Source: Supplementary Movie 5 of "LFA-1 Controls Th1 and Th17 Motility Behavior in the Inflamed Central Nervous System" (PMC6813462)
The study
The authors use two-photon microscopy in living, anaesthetised mice with experimental autoimmune encephalomyelitis (EAE, a multiple sclerosis model) to film transferred Th1 and Th17 cells in the spinal subarachnoid space, and test the role of the integrin LFA-1.

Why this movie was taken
It is the 'before' recording of a before/after pair; no anti-LFA-1 antibody has been applied yet. MOG35-55-specific Th17 cells (blue; the dye is probably CMAC) were injected intravenously into MOG-immunised C57BL/6 mice about 48 h before imaging of the exposed lumbar cord at disease peak (clinical score 4). Blood vessels are red (intravenous Qdot 655). Single panel, a 3D rendering in a gridded box; the thin white lines are apparently cell tracks. Methods give stacks about 70 µm deep. The printed clock runs from 0 to 30 min 14.5 s. Scale bar 50 µm.

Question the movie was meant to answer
How do Th17 cells behave in the spinal leptomeninges, near and away from vessels, before antibody treatment?

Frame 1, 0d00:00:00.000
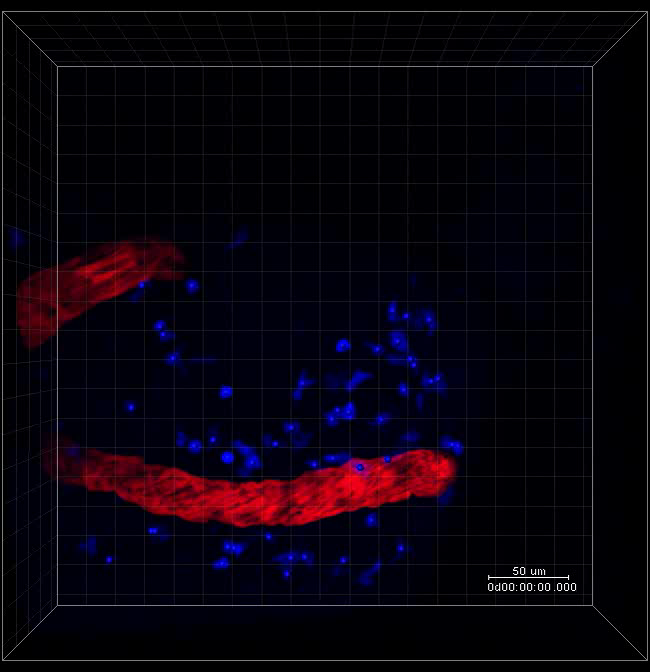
The spinal leptomeninges are already seeded with MOG-specific Th17 cells at this point, at peak EAE. About sixty labelled cells are scattered around two Qdot-filled vessels, and nearly all lie outside the lumen. The larger vessel, close to 30 µm wide, is probably a leptomeningeal venule. Its plasma is crossed by dark oblique streaks, as expected when unlabelled blood cells sweep past during the scan, so it is probably perfused.

In other EAE work, effector T cells arrest on leptomeningeal vessels, crawl inside them, cross the wall, then scan its outer surface and the pia, where phagocytes presenting myelin antigen can reactivate them (PMC5116921). LFA-1 on the T cell binds ICAM-1, which inflammation raises on endothelium and on local myeloid cells. This recording sets the motility baseline before LFA-1 is blocked.

The Th17 cells cluster mostly between the two vessels, with several against the large vessel's edge and a smaller group on its far side. One or two overlie the vessel, but this projection cannot say whether they are inside, on or above it. Some cells are round, others drawn out over 15-20 µm. The elongated ones are probably polarised for crawling and the round ones perhaps arrested, but one time point cannot show movement.

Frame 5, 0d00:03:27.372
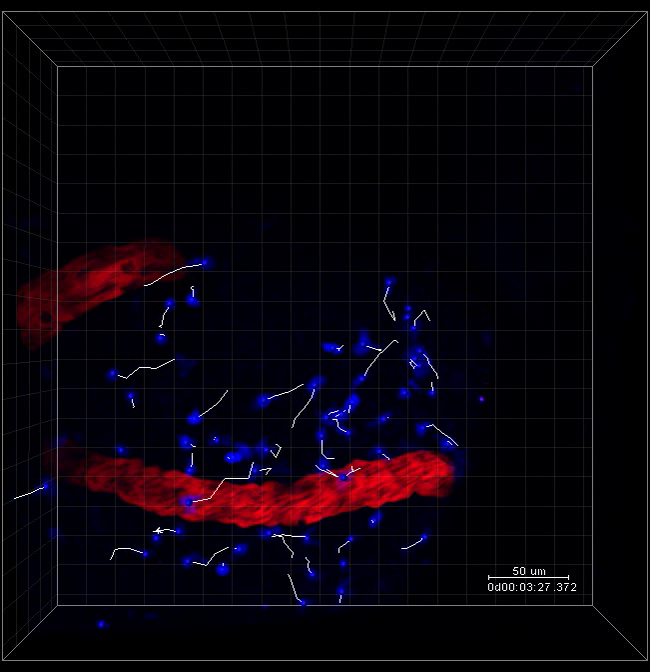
Most of the Th17 cells are crawling, each on its own heading, so this looks like active amoeboid search rather than carriage by fluid. Both vessels hold their place while neighbouring cells leave in different directions, which rules out tissue drift and argues against one shared chemotactic pull. A typical cell moves at about 5 µm/min in projection, matching the mean reported for Th17 cells in the same kind of preparation (PMC10151683). The straightest movers cover about 25-40 µm in three and a half minutes, roughly 7-12 µm/min, while others double back within a cell length or two. The confined cells may be probing antigen-presenting phagocytes, which are unlabelled here.

The fastest cell starts just outside the large vessel and travels over it, ending about 50 µm away at some 15 µm/min or more. Because it began outside, it is probably crawling on the outer wall; entry into the lumen is less likely but not excluded.

Roundness was a poor guide to arrest: one round cell between the vessels elongated and moved about 25 µm, though another beside the large vessel barely shifted.

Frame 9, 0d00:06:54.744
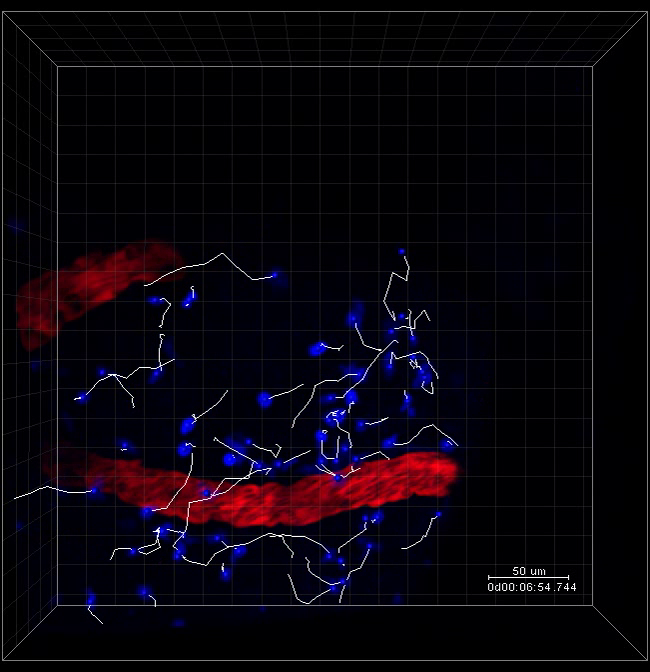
The Th17 cells are still searching in all directions, and the big vessel is no barrier to them. The cell last seen over it has now emerged on the far side, and a second has followed from the same margin to the opposite edge. Neither moved steadily along the vessel's length, and entering and leaving the lumen would need two wall crossings within minutes. They were therefore probably crawling on or just outside the wall, though depth is unresolved. Another cell does follow the vessel, coming about 30 µm onto its dimmer end at 9 µm/min.

Motility is stop-and-go. Two cells between the vessels that had each travelled about 25 µm have nearly halted, one now rounder, while a cell leaving the smaller vessel covers about 50 µm of path, roughly 15 µm/min, as fast as the first crosser. Another stays pinned at the big vessel's near margin, and several keep circling close by. Those pauses could be antigen encounters with unlabelled phagocytes, or local LFA-1–ICAM-1 adhesion; this movie cannot separate them.

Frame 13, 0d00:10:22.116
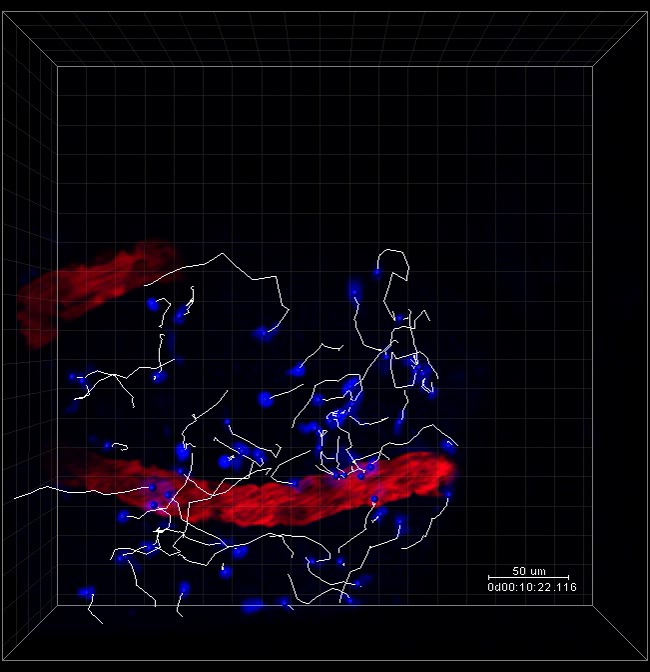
The Th17 cells are now gathering at the large vessel from both sides as well as crossing it. Near its dimmer end, one cell travels about 35 µm partly along the vessel (around 10 µm/min), while two that were in the far-side tissue climb onto it, leaving three close together. Another group lines the near margin. Inflamed perivascular tissue probably offers adhesion ligands, perhaps including ICAM-1, or phagocytes worth probing, though chance encounters could also bring cells together. The lengthwise mover came in from beyond the vessel's visible dim end, so its route cannot tell intraluminal crawling from crawling along the outer wall; the two that climbed from tissue are more probably outside.

Contact does not hold every cell: one that was over the vessel returns to the near margin, and an earlier crosser keeps moving away. The second crosser does the opposite, stopping at the far edge of the dimmer end for the last couple of minutes. Away from the wall, the fast cell from the smaller vessel turns sharply but covers another 40-45 µm. Of the two paused cells, one resumes while the round one stays put, perhaps in a longer antigen contact.

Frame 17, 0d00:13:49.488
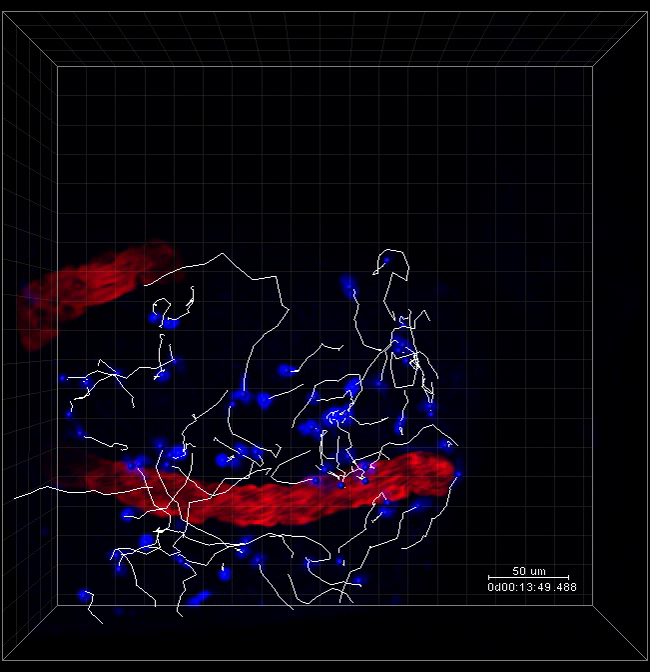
The Th17 gathering at the large vessel's dimmer end was brief. The cells that met over the vessel have moved on to its near margin, leaving that stretch clear; for the two that came from the far side, this completes a crossing. Tissue-to-tissue passage within minutes again favours a route outside the lumen, with depth still unresolved. The wall there supports both passage and arrest, since the earlier crosser has not left the far edge.

Toward the brighter end, the near-margin group stays within roughly 10-15 µm, while one cell slips off the far edge. Such local retention could reflect patchy integrin ligand or antigen-presenting phagocytes, neither visible here.

Between the vessels, the fast cell keeps crawling at about 12 µm/min for another 40 µm and comes up beside the round cell that has hardly moved for several minutes. Both may be sampling one unlabelled phagocyte, or this may be a chance meeting. Nearby, a tight knot of cells remains confined.

The fast cell is becoming an exception. Typical speed has dropped from about 5 to about 3 µm/min, and half the cells now shift less than 6 µm in three and a half minutes. Accumulating antigen stops could do this, as could an effect of imaging or anaesthesia; no antibody has been given.

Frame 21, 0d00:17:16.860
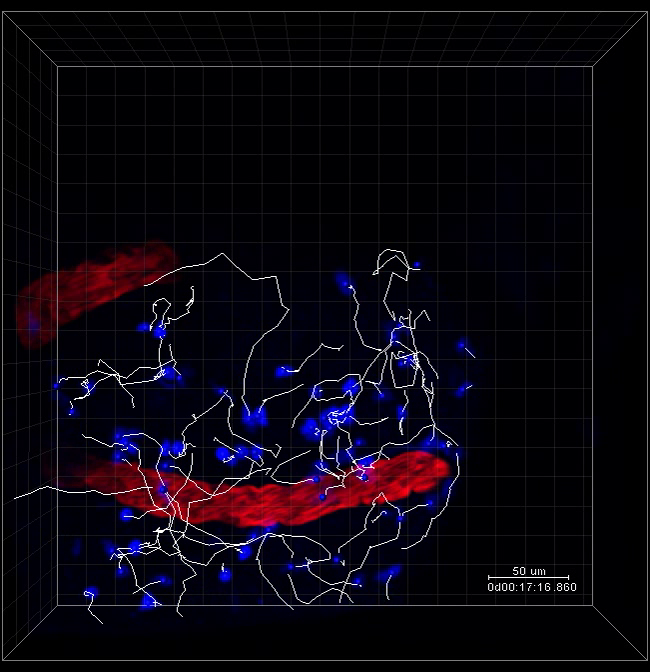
The fast Th17 cell switches from search to holding. It slows to about 4-5 µm/min and converges with the round cell beside it, which also moves 10-12 µm, so its long pause was not permanent arrest. The two meet and stay together for the last minute or two. That fits a shared target, perhaps an unlabelled phagocyte, better than a chance pass. Direct T cell-T cell adhesion through LFA-1 and ICAM-1, known among activated T cells, could also hold them; neither is visible here.

This switch matches a wider one. Typical speed is now about 2 µm/min, less than half its starting value, and most cells move less than half a cell length or so over the interval.

The large vessel still attracts and releases cells. One cell starts about 20 µm off the far side, crawls nearly straight for 45 µm (about 13 µm/min) and climbs over the dimmer end, while another reaches the far edge. Meanwhile, several cells there leave the near margin. The approach from tissue again favours the outer wall, with depth unresolved. The brighter-end group and the knot stay confined.

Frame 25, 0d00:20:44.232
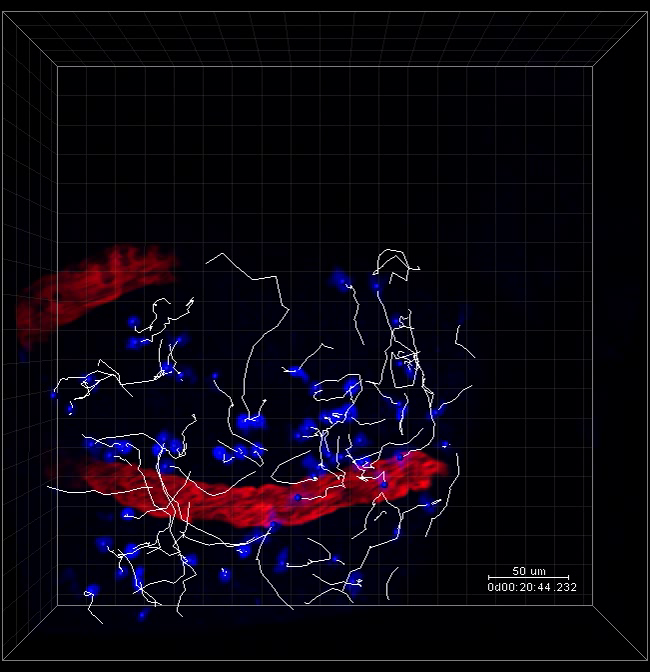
The paired Th17 cells between the vessels stay together for another three and a half minutes, moving only a few micrometres. This strengthens the case for a sustained hold over a chance pass, though a shared phagocyte and direct T cell adhesion both still fit.

The large vessel's brighter end is no longer just a holding site. Two cells there creep over the vessel in opposite directions, about 13-15 µm each (roughly 4 µm/min), while a third rounds the end and moves some 20 µm onto the near margin. Slow, opposed movement means blood flow is not carrying them and suggests adhesive crawling, probably on the outer wall. Slow crawling inside the lumen is not excluded.

At the dimmer end, the cell that had climbed on from the far side reaches the near margin within about a minute, completing its crossing. Another cell stays fixed at the far edge, so the wall supports both passage and arrest. The knot remains confined.

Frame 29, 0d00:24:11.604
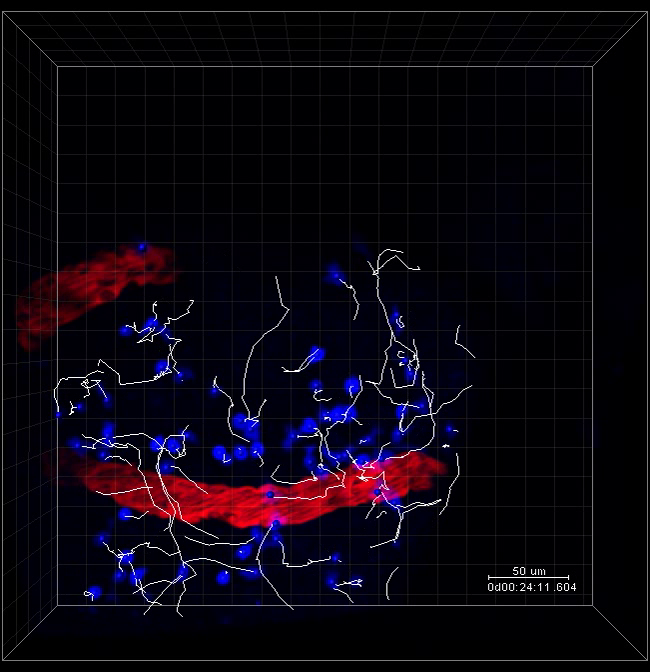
The large vessel is now acting as a substrate for slow, adhesive crawling. The Th17 cell that came over from the near margin crawls another 17 µm or so along the vessel at about 5 µm/min, while its neighbour nearer the brighter end creeps only about 5 µm. Lengthwise travel makes slow intraluminal crawling harder to dismiss, but its start beside the vessel still favours the outer wall.

Two more cells come in from the far side, moving about 15 and 20 µm to the vessel. One stops beside the cell still fixed at the far edge, so that spot may offer ligand or a phagocyte. Farther out, two cells cover 35-40 µm of path at 10-12 µm/min, fast exceptions in a population whose typical speed is now under 2 µm/min.

Between the vessels, the pair is loosening as one partner shifts toward a stationary trio, suggesting a contact of minutes rather than stable arrest. At the smaller vessel, faint Th17 signal first shows over the lumen in projection, then a brighter cell lies at its edge. It may have come from blood, or from beneath the vessel, where its signal would be weakened; depth does not resolve this.

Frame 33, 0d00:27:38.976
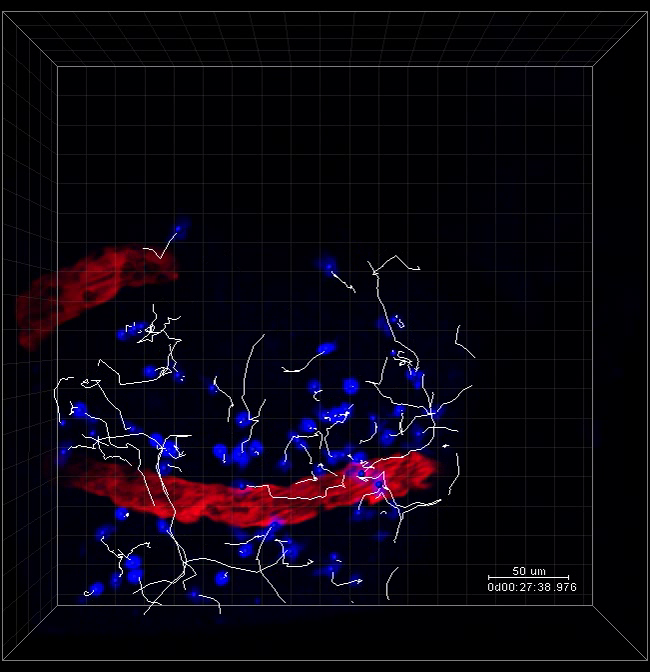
The Th17 pair between the vessels has come apart. One partner moves about 15 µm into the stationary trio while the other stays near the meeting point, ending roughly ten minutes of contact. The hold was therefore reversible; a shared phagocyte or direct T cell adhesion remains possible, and the new stop could be another antigen encounter.

The lengthwise crawler on the large vessel travels about 20 µm further, then slows sharply at the near margin. A neighbour stays fixed at the far edge throughout, so different adhesive states coexist on one wall. Crawling outside still seems likelier than in the lumen, with depth unresolved. Another cell approaches from the far side, covering about 30 µm and speeding up to 10-12 µm/min before reaching the wall.

The cell at the smaller vessel moves along its edge, dips back over it, then turns and leaves, about 35 µm of path at 10 µm/min. That shows release from the vessel region. The faint signal seen over the vessel beforehand makes exit from blood possible, but passage beneath or over it would look the same, so it cannot be called extravasation.

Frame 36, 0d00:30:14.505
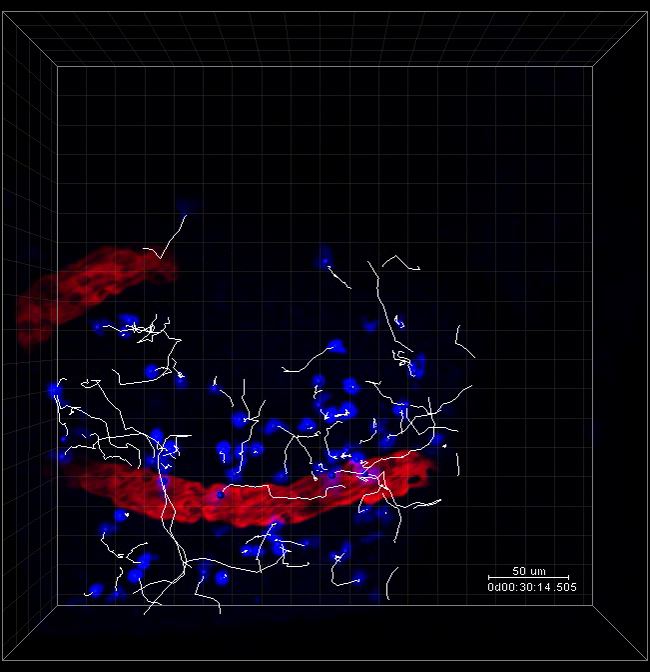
The Th17 cells are still both crossing and crawling along the large vessel as this baseline ends. The cell that had come in from the far side climbs over the dimmer part and nearly reaches the near margin, about 27 µm at 10 µm/min. Arriving from tissue and crossing rather than following the vessel again favours the outer wall, with depth unresolved. The lengthwise crawler's slowdown was only a pause: it creeps another 14 µm or so, back over the vessel, while its neighbour stays fixed at the far edge.

The former pair partner appears to pass through the trio and stop at the large vessel's near margin, so that contact was brief. The cell from the smaller vessel keeps leaving and fades, probably moving out of the imaged depth.

Before LFA-1 blockade, then, these cells still mix fast search, slow wall crawling and reversible stops, but the balance has shifted. Typical speed is about 2 µm/min, less than half its starting value, and fast movers are few. This baseline is not steady, so further slowing after antibody could not be put down to LFA-1 without allowing for it.

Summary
MOG-specific Th17 cells patrol the inflamed leptomeninges by crawling and switch reversibly between search and adhesion, but the population slows as the baseline runs. At 0 min about sixty labelled cells lie around two Qdot-filled vessels, nearly all outside the lumen in projection. In the first 7 min most crawl on separate headings, typically at about 5 µm/min and the fastest at 10-15, while the vessels stay put, so neither tissue drift nor flow carries them. Cells cross the large vessel in both directions, gather at its dimmer end near 10 min and disperse by 14 min. By then typical speed has fallen to about 3 µm/min, and from 17 min it stays near 2, with few fast movers. Between the vessels, a fast cell slows near 17 min and joins a round neighbour; they separate at about 24-28 min. From 20 min others creep over or along the large vessel at about 4-5 µm/min, while some stay fixed at its far edge. In other EAE work, integrins and antigen-presenting phagocytes influence such movement and stops (PMC10151683, PMC5116921); neither is labelled here.

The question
Before antibody, Th17 cells away from vessels mix fast, multidirectional search with confinement and stops lasting minutes (frames at 6:54 and 17:16). Near the large vessel they arrive from tissue, cross quickly, crawl along it or stay fixed at its edge, and many leave again (17:16, 24:11, 30:14). Vessel contact therefore does not impose one behaviour. The movie answers the question partly. It shows motility clearly, but projection cannot separate luminal from outer-wall crawling; routes beginning in tissue favour the outer wall. No extravasation is shown convincingly; the nearest candidate is a cell seen faintly over the smaller vessel before leaving it (24:11, 27:38). LFA-1 dependence cannot be judged from this movie, and the slowing seen without antibody complicates any before/after comparison.

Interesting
1. Several Th17 cells reuse one route across the large vessel's dimmer end, with overlapping tracks at 24:11 and 30:14. This could mark a collagen strand, trabecula or ligand-rich strip. Confidence is moderate for the overlap, low for the cause. Second-harmonic imaging and ICAM-1 labelling, with tracks compared against randomised paths, would test it.

2. The Th17 cells slow to less than half their starting speed before any antibody. The paired after-antibody movie runs at about the late-baseline typical speed throughout, with fast steps rarer still. Antigen stops may be accumulating, or light, temperature or anaesthesia may act. Confidence is high for the slowing, low for its cause. A second untreated recording, an isotype-antibody control at matched times, and a calcium or NFAT reporter would separate these.

3. Two Th17 cells stay together for roughly ten minutes, then part. They may share an antigen-presenting phagocyte or adhere directly. Confidence is high for proximity, low for contact or signalling. Labelled phagocytes, a calcium or NFAT reporter in the T cells, and MHC class II blockade would distinguish these.

